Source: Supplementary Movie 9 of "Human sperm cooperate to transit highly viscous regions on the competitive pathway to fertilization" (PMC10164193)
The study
The authors bring human semen into contact with media of different viscosity in a small channel on a glass slide, to mimic viscosity contrasts in the female reproductive tract, and film how sperm swim singly and in groups (sperm in contact at the head region, with free flagella).

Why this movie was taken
It is a control for medium chemistry. The interface joins two media of about the same nominal viscosity (65 cP) but made with different polymers, polyvinylpyrrolidone (PVP) and methylcellulose (MC). A sperm group is followed as it migrates between them, apparently from PVP to MC, though the direction is not stated explicitly. Unlabelled sperm, greyscale transmitted light; assays in this study used a 20× objective. Single panel; the view and apparent magnification differ between the first and last frames. Many frames are repeats. Whether the semen was donor (frozen) or patient (fresh) is not stated. No clock or scale bar; playback speed is not given.

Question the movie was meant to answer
How does a sperm group behave when the polymer of the medium changes but the nominal viscosity does not?

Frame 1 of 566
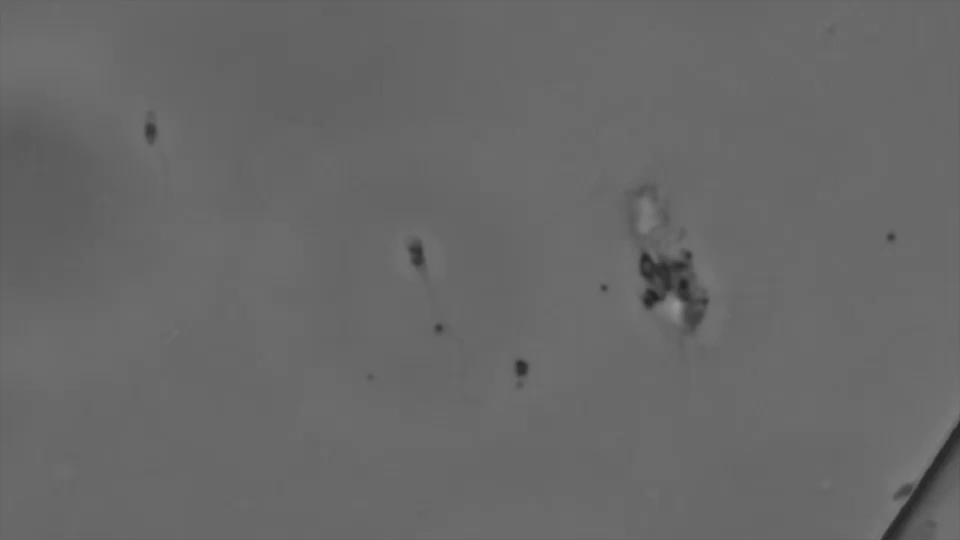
Human sperm in a viscous polymer medium are the system here. Each has a compact, DNA-packed head, a mitochondria-rich midpiece and a flagellum, whose dynein motors slide microtubules to send bending waves toward the tip. At this scale drag swamps inertia, so a cell advances only while its tail keeps beating. In a group, heads touch while the tails stay free, so net thrust depends on how the cells align and whether their beats cooperate. PVP and methylcellulose can share a nominal viscosity yet differ in elasticity and shear-thinning, so the crossing tests whether a group responds to more than bulk viscosity.

At the start, the cells are sparse. One sperm, or possibly a pair with closely apposed heads, trails a long, gently curved flagellum, and another head lies farther off with only a faint tail. The largest cluster packs several dark, head-sized bodies against paler material, making it a candidate for the group, although few tails resolve and it could be sperm stuck to debris or other semen cells. The sharp oblique edge at the field's corner may be the PVP–MC interface, but a channel or bubble edge would look similar. One still cannot show whether any cell is beating or which way it is heading.

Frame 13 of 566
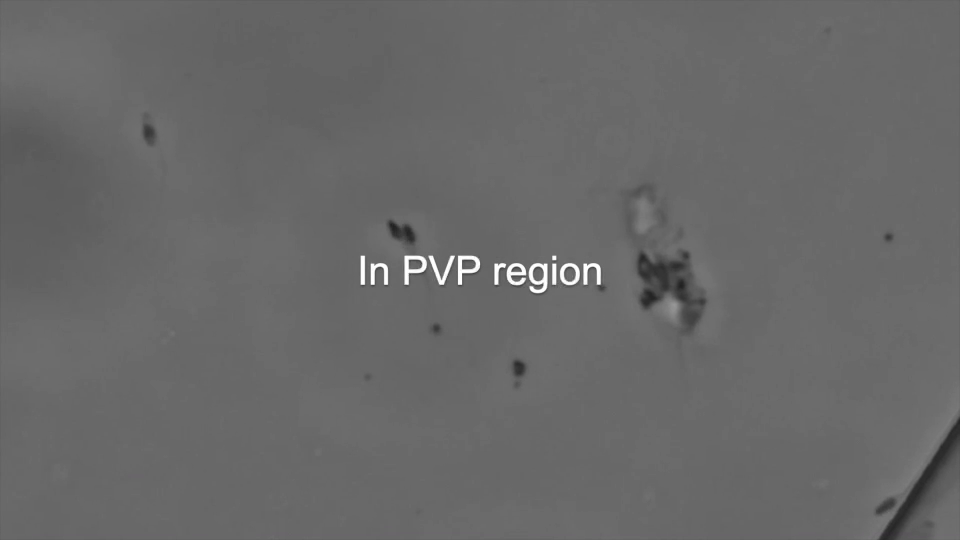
The moving group is a pair of sperm swimming together through the PVP, the region named by the caption. Their two heads stay in contact while advancing roughly one head length, away from the tail, as the trailing flagellum changes its bend from frame to frame. The large cluster and nearby cells barely shift, so bulk flow is unlikely to carry the pair; flagellar thrust against viscous drag is the better explanation. Only one faint tail path resolves, so the two tails may beat close together, or one may be out of focus.

The heads first overlap as a blurred body, then separate into two dark ovals side by side. The pair has probably rolled or tilted, rather than two cells having just joined, though a focus change may contribute.

A lone cell beside the oblique edge also moves, roughly along it, while the sperm off to the side hardly advances. My earlier choice of the large cluster as the group looks wrong: it does not travel.

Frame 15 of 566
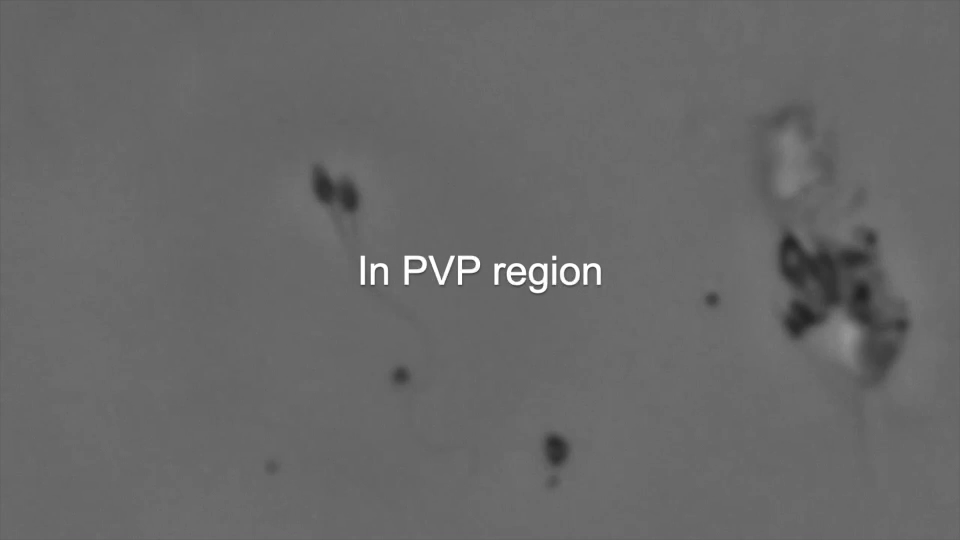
The pair appears to be two sperm whose heads touch side by side and whose flagella run back in parallel. The view has been enlarged, so the cells' larger size and changed positions are not growth or travel. Measured against the stationary bodies around them, the heads advance only a small fraction of a head length, and the last two frames look essentially the same, so this interval says little about speed.

The enlargement helps with the tails: a thin process leaves each head, and the two converge just behind the midpieces into a narrow, curved path. This supports two flagella lying close together, rather than one hidden out of focus. Fluid forces between neighbouring tails could keep them close and perhaps bring their beats into phase, but synchrony cannot be judged here.

The large cluster keeps its shape, with one faint, straight filament. It is probably sperm or other cells stuck to debris.

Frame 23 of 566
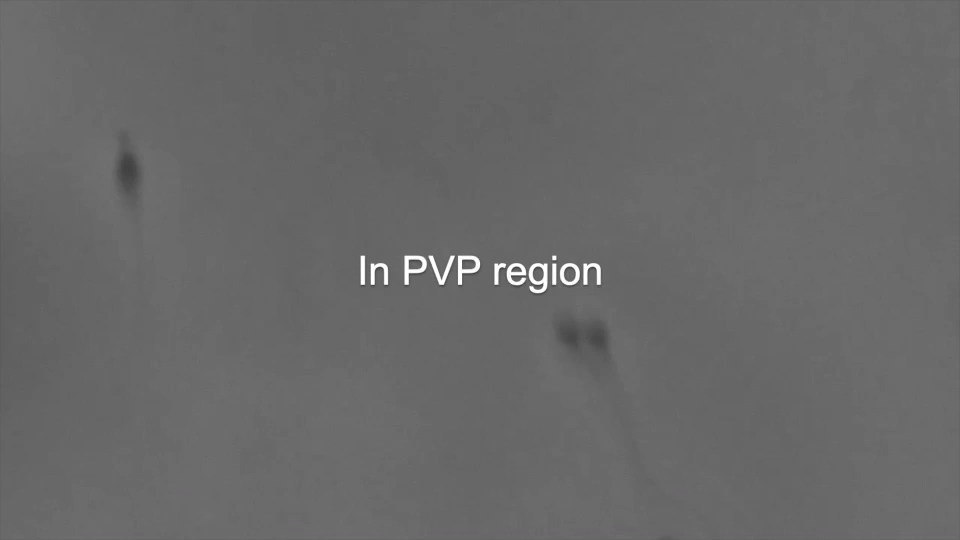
The paired sperm keep swimming through the PVP as a unit, their two flagella apparently working nearly together. Before the view changes, the touching heads advance a little under one head length past bodies that stay put, so the tails' thrust, not bulk flow, is moving them. The tails leave the heads separately, then merge into one path that alternates between bowed and nearly straight. If the beats were far out of step, the tails should splay apart, so this favours similar phase, probably through fluid coupling, though one faint tail could be hidden. The heads grow paler and rounder as they advance, suggesting the pair is rolling or leaving the focal plane.

The last frame jumps to another field without the cluster, so its displacement gives no speed. A pair, presumably the same one, still has its heads together and tails trailing. A lone sperm with a narrow head, perhaps seen edge-on, lies ahead and points roughly the same way, but one frame cannot show whether it is swimming.

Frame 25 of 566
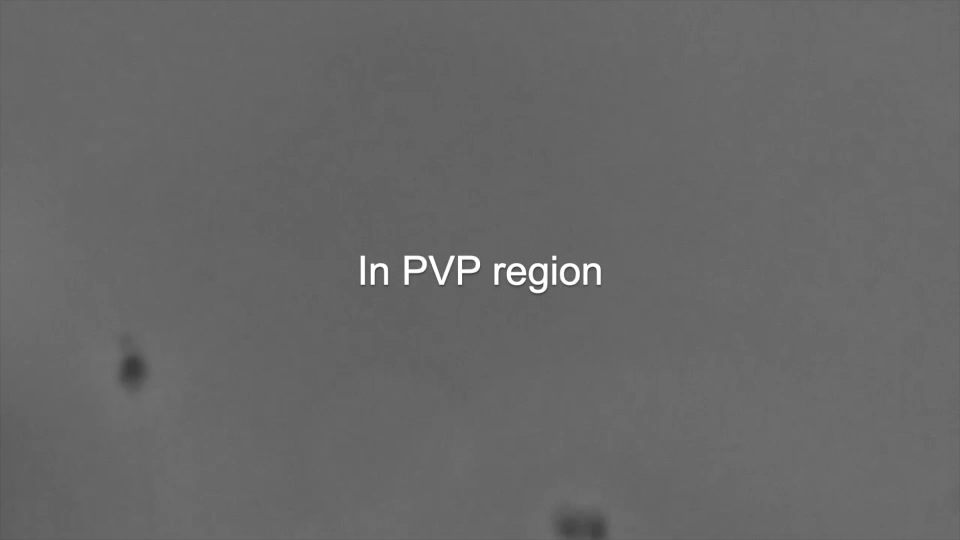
The pair remains joined at the heads in PVP, but this interval shows almost no net swimming. Both heads and the lone sperm jump several head lengths toward their own tails, by nearly the same amount. Sperm rarely drive themselves tail-first, and two separate swimmers would not match so closely, so the operator probably moved the stage to keep the pair in view. A brief bulk flow is possible but less likely, with no fixed body here to rule it out.

With that shared shift removed, the pair gains only a small fraction of a head length on the lone cell. Since the lone cell may itself be swimming, this gives a relative advance, not a speed.

The lone sperm's head changes from narrow to rounder. Human sperm heads are flattened, so it may have rolled or tilted as its flagellum beat, although refocusing could do the same. The pair's tails are now outside the field, so their coordination cannot be assessed.

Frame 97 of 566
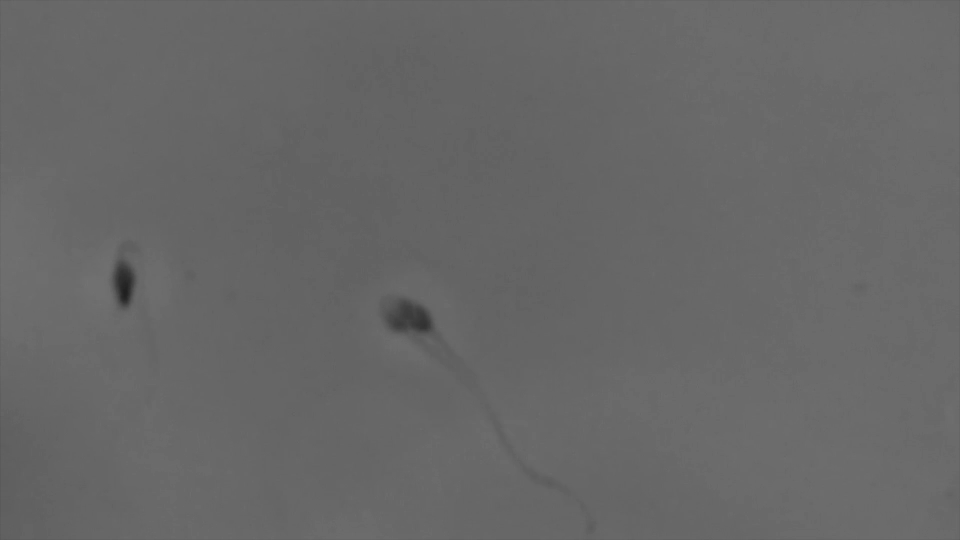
The pair swims steadily through the PVP, covering about six head lengths in a nearly straight path. Small specks in the medium stay put, so this is true propulsion rather than flow or stage motion. The heads remain in contact as they lie side by side, close into one narrow dark profile, reopen with the stagger on the opposite side, then close and reopen again the first way. The two eclipses come about 33 frames apart. This strengthens the case that the pair rolls about its long axis as a unit, each eclipse marking about half a turn, though the direction stays unresolved.

The two tails leave separate heads and merge into one undulating path, favouring similar beat phase, probably through fluid coupling.

The lone sperm advances only about two head lengths. A thin loop leads its head and a faint tail runs back alongside, while the paler end of the head, probably the acrosomal cap, faces backward. These suggest a sharply bent neck or midpiece that carries the head folded backward. Such a defect would probably waste thrust, so the pair's faster progress cannot be credited to grouping alone.

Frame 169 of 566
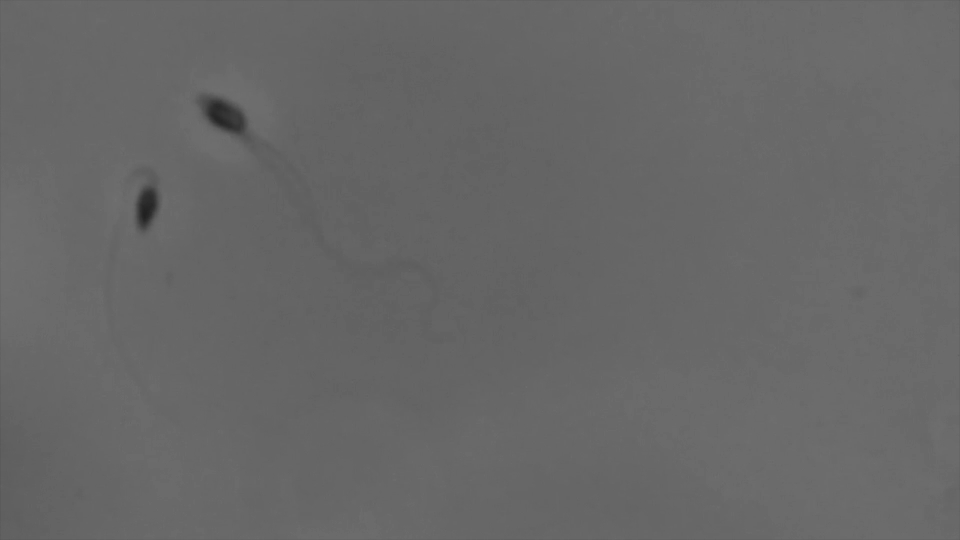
The pair holds its course and pace through what is still probably PVP, gaining about one head length per 12 frames, much as before, with no sign of an interface. A distant speck in the medium stays fixed, so flagellar thrust carries the pair.

The heads stay together while showing broad, paler faces side by side, then partly eclipsing one another as narrower, darker profiles. This repetition supports rolling as a unit, though its direction stays unclear. The two tails now often resolve as separate, parallel paths with matching curvature, better evidence for similar phase than a merged line. Bending is gentle near the heads and steep near the tips, as in other human sperm in viscous media, where drag damps proximal bending.

The lone sperm gains under two head lengths. Its leading loop alternates between hook and knob, and its trailing tail switches sides, as expected if a folded-neck cell rolls. The pair overtakes it without contact or visible deflection.

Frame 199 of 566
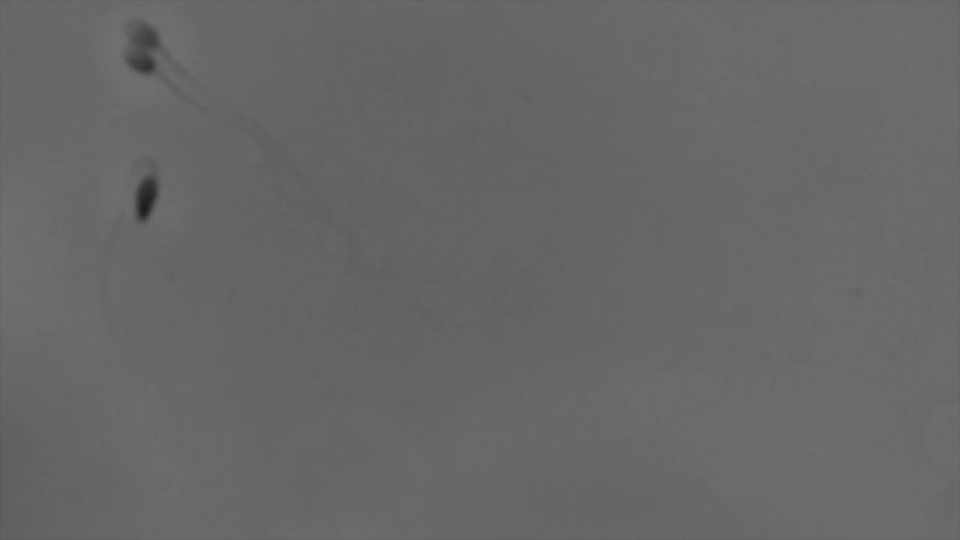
The pair rolls through roughly a quarter turn while swimming on at its earlier pace, about two head lengths over this interval against specks that stay put. The heads begin nearly stacked, one hiding the other. The tails then line up into a single, almost straight path, and both heads and tails open out side by side. Because heads and flagella eclipse and separate at about the same time, the pair probably turns as one body. While they reopen, one head is dark and the other paler, as expected if they lie at different depths. The straight tail path may be the bending plane seen edge-on, although a low-curvature moment of the beat would look similar.

Once separated, the tails keep broadly similar curvature, favouring similar phase, though their fading tips prevent a full comparison.

The lone sperm's tail still flexes, but its head gains only about a fifth of its length and its leading hook persists, so the beating yields little thrust. No interface or change in the pair's gait is evident.

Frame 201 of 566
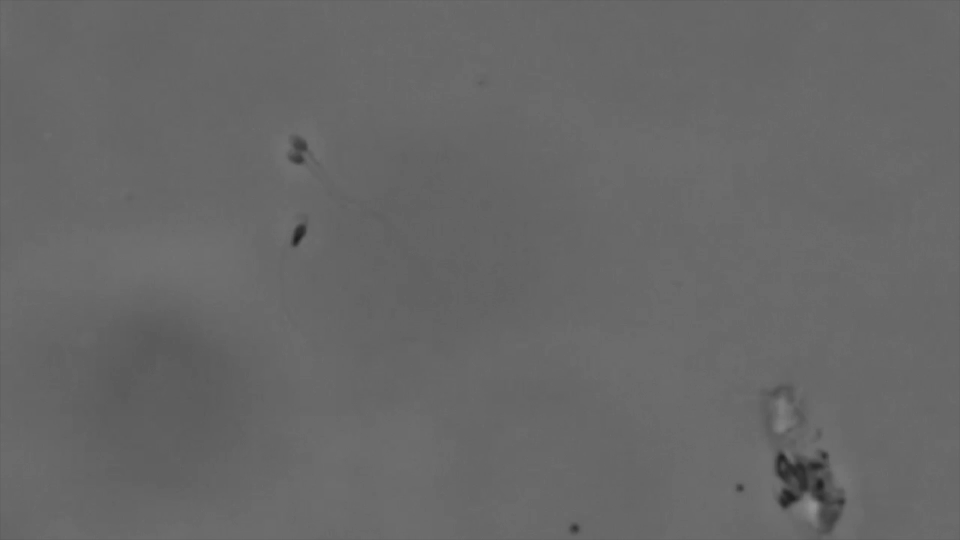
The pair stays joined and keeps its heading, but this interval itself shows almost no measurable progress. The view widens once and the last two frames are nearly identical, so the smaller cells and their new positions are not biological changes.

The wider field brings back the same cluster of dark, head-sized bodies beside which the pair started, unchanged in size, shape and orientation, and now well behind on the tail side. Measured against it, the pair has swum about 17 head lengths since the first frame, or close to one per 12 frames, despite the stage moves between. So its drive in PVP was sustained, and the earlier backward jump was indeed the stage. The cluster's unchanged orientation also shows that the view has not rotated.

The heads remain side by side, and their tails separate at the necks before merging into one path, so the close tail alignment persists. The lone sperm's head tilts slightly relative to the pair, consistent with turning in place while its tail yields little thrust. The broad, soft shadow ahead has no sharp boundary, so it is not good evidence of the PVP–MC interface.

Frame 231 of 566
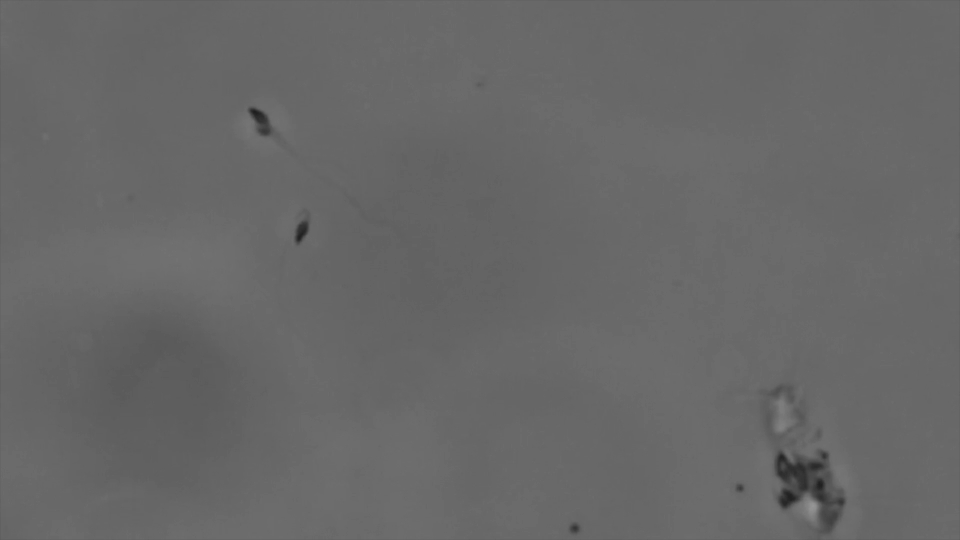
The pair keeps swimming but turns over more slowly, gaining about two head lengths in small, even steps, a little slower than before. The cluster and specks behind it hold still, so flagellar thrust, not flow or stage motion, carries it. Nothing ahead shows a sharp boundary, so there is no visible sign that the pair has met the PVP–MC interface.

The heads stay open side by side for most of the interval. No eclipse has come for almost 60 frames, whereas earlier ones came about every 33, so this half-roll is clearly longer. The pair may be near a surface, or polymer may already be mixing in, but the frames show neither. Late on, the heads turn from broad, paler ovals to an oblique, overlapping arrangement in which the leading head is narrow and dark, as rolling of flattened heads would explain. The leading head also seems to get slightly farther ahead, perhaps because the heads pivot or slide at their contact, though tilt could do the same. The tails alternately resolve as two parallel lines and merge, bending mostly toward their tips, which still favours similar phase.

The lone sperm's head rocks back and forth with almost no net gain, and its leading loop persists. Its flagellum is probably working, but the folded neck turns much of that effort into wobble.

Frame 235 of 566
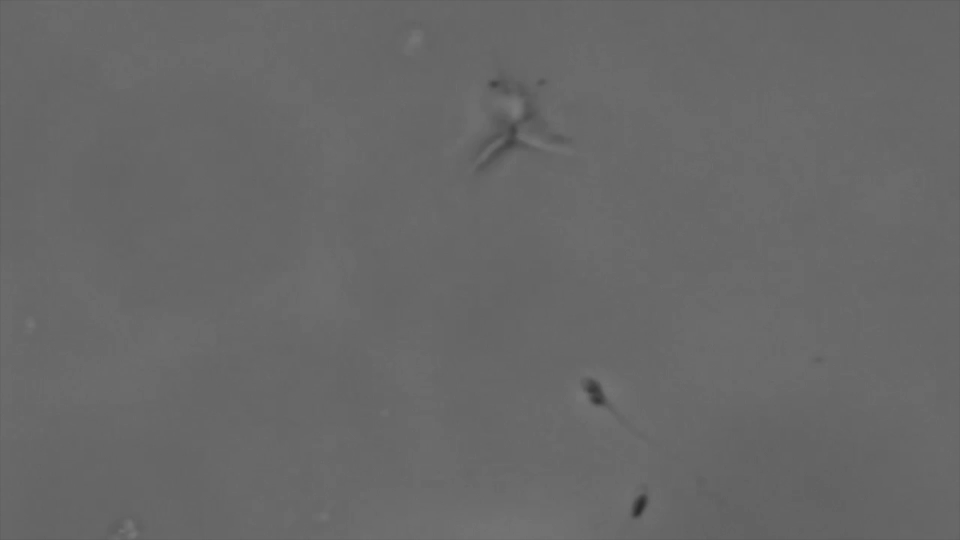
The pair stays together and keeps the same heading, with no measurable swimming in this interval. Both heads and the lone sperm shift many head lengths tailward by almost the same amount, smearing on the way, so the stage was moved to follow them. With the shared shift removed, the pair gains at most a small fraction of a head length on the lone cell, whose orientation hardly changes.

The heads now show as two staggered, overlapping ovals, broader than the narrow leading profile before, which fits continued rolling. The tails emerge as one merged line, so their phase cannot be judged.

The broad shadow moves with the cells until it leaves the view, so it is probably an out-of-focus object in the chamber rather than an interface. The move also reveals a branched, refractile body ahead, most likely debris or a polymer strand. It is a possible obstacle, but by itself no evidence that methylcellulose begins there.

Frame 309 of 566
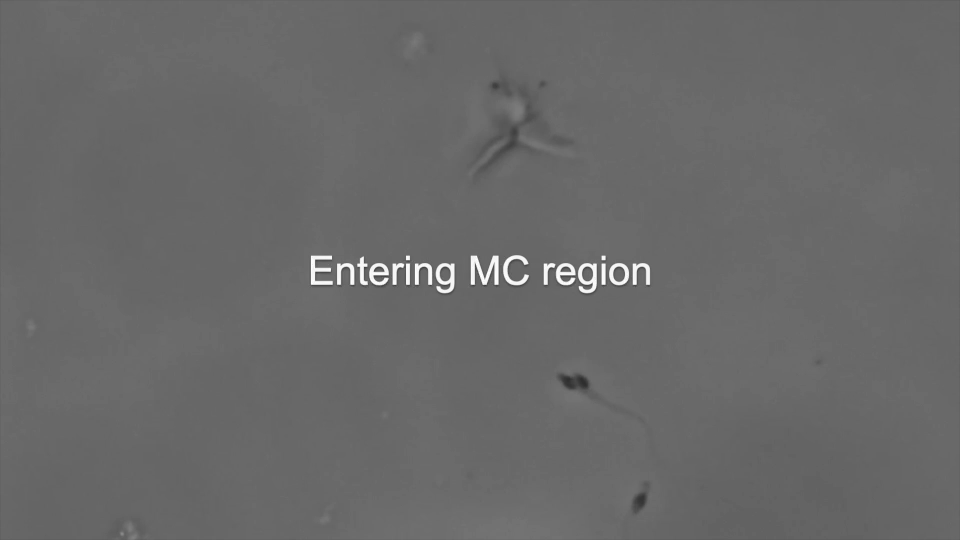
The paired sperm reach the methylcellulose (MC) side still joined at the heads, according to the caption, which also settles the direction as PVP to MC. They swim roughly one head length past fixed debris before the movie holds on one image, so their later stillness is an editing pause, not an arrest at the interface.

The head pair swings sideways as it advances: two staggered ovals darken into one narrow profile, then reopen side by side. The tails, almost straight at first, bend sharply toward the tips while still sharing one path. Rolling plus a beat-driven yaw would explain this, and similar swings occurred in PVP; a lasting turn toward MC cannot be judged yet. The lone sperm gains only about a third of a head length, its leading hook still present.

No boundary is visible, probably because the polymers match optically or have intermixed. The oblique edge I first suspected was therefore probably not the interface.

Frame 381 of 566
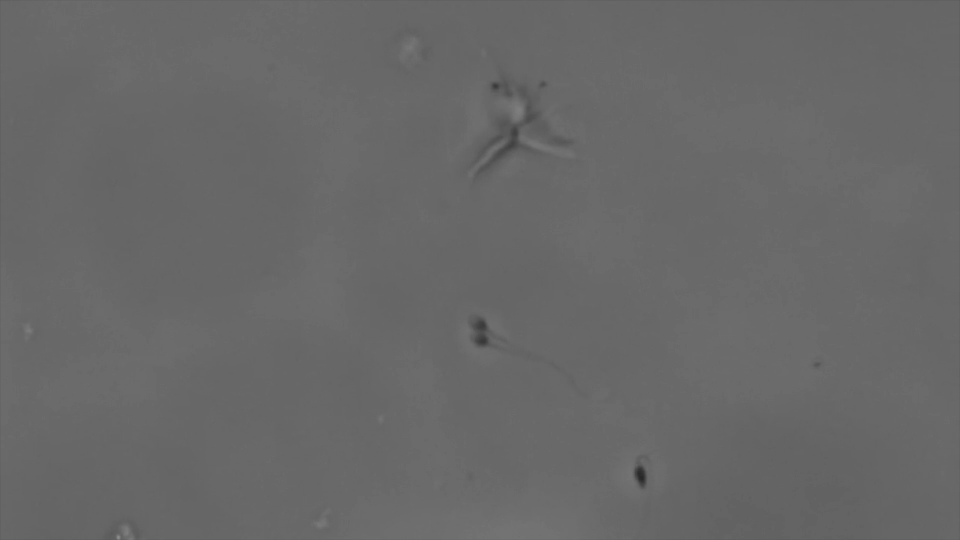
The paired sperm swim on into what the caption labels methylcellulose (MC), with no visible change in how they move. Once the held image ends, they cover about five head lengths past fixed debris, still close to one head length per 12 frames as in PVP. The pair neither stalls, reverses nor splits. Its path bends only slightly, within what yawing heads could produce, so the sideways swing at entry was not the start of a sharp turn.

The heads cycle from broad, pale faces through one dark, eclipsed profile to two narrow ovals, then to rounder faces, so rolling continues. The tails share one path, then separate just behind the heads while keeping similar curvature, which favours persistent coupling.

The simplest reading is that matched viscous drag leaves the beat's thrust and the head contact undisturbed by polymer chemistry. If the polymers have mixed here, though, the pair may not yet be in pure MC.

The folded-neck sperm gains only about one head length, its loop still leading.

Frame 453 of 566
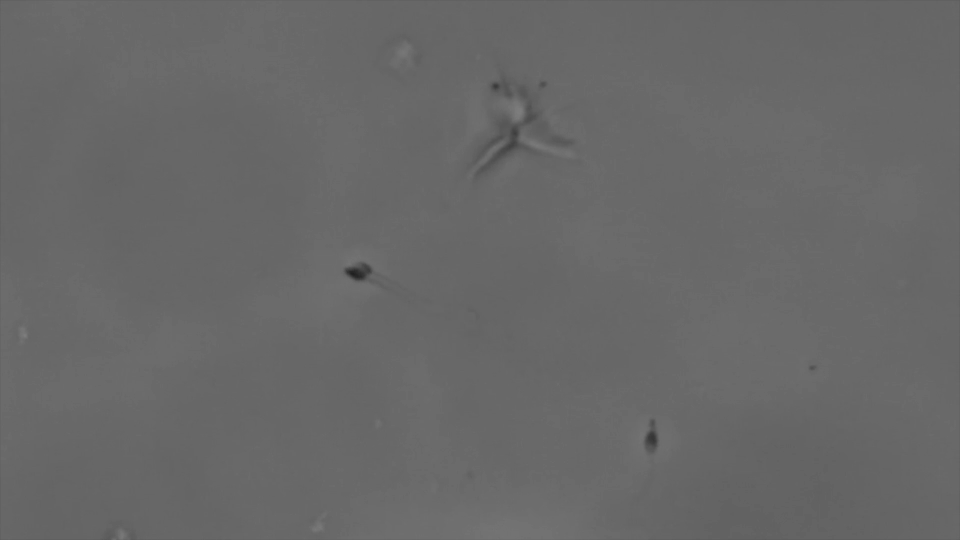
The pair swims on through the labelled methylcellulose at close to its PVP pace, covering five to six head lengths in small, fairly even steps along a nearly straight path. Several suspended specks drift by about a quarter of a head length while the branched body stays put, so any background flow is far too weak to explain this; flagellar thrust does. The longer run strengthens the case that the polymer change leaves propulsion and head contact intact, though mixing remains possible.

The heads turn from side by side into one narrow, dark profile, then reopen as staggered ovals, so rolling continues. It is slower, however: this eclipse comes about 60 frames after the last, against about 33 through much of the PVP run. Bovine sperm lose rolling more readily to viscoelasticity than to viscosity (PMC8387022), so MC's elasticity could contribute, but a slow half-turn had already occurred before the labelled entry. The tails merge and separate with similar curvature and bend mainly toward their tips, still favouring similar phase.

The lone sperm, almost stationary for the first half, then advances about one and a half head lengths loop-first as its head pales and its hook becomes a knob. It can therefore generate intermittent thrust, perhaps when rolling reorients its folded tail, so my description of mostly wasted effort was too simple.

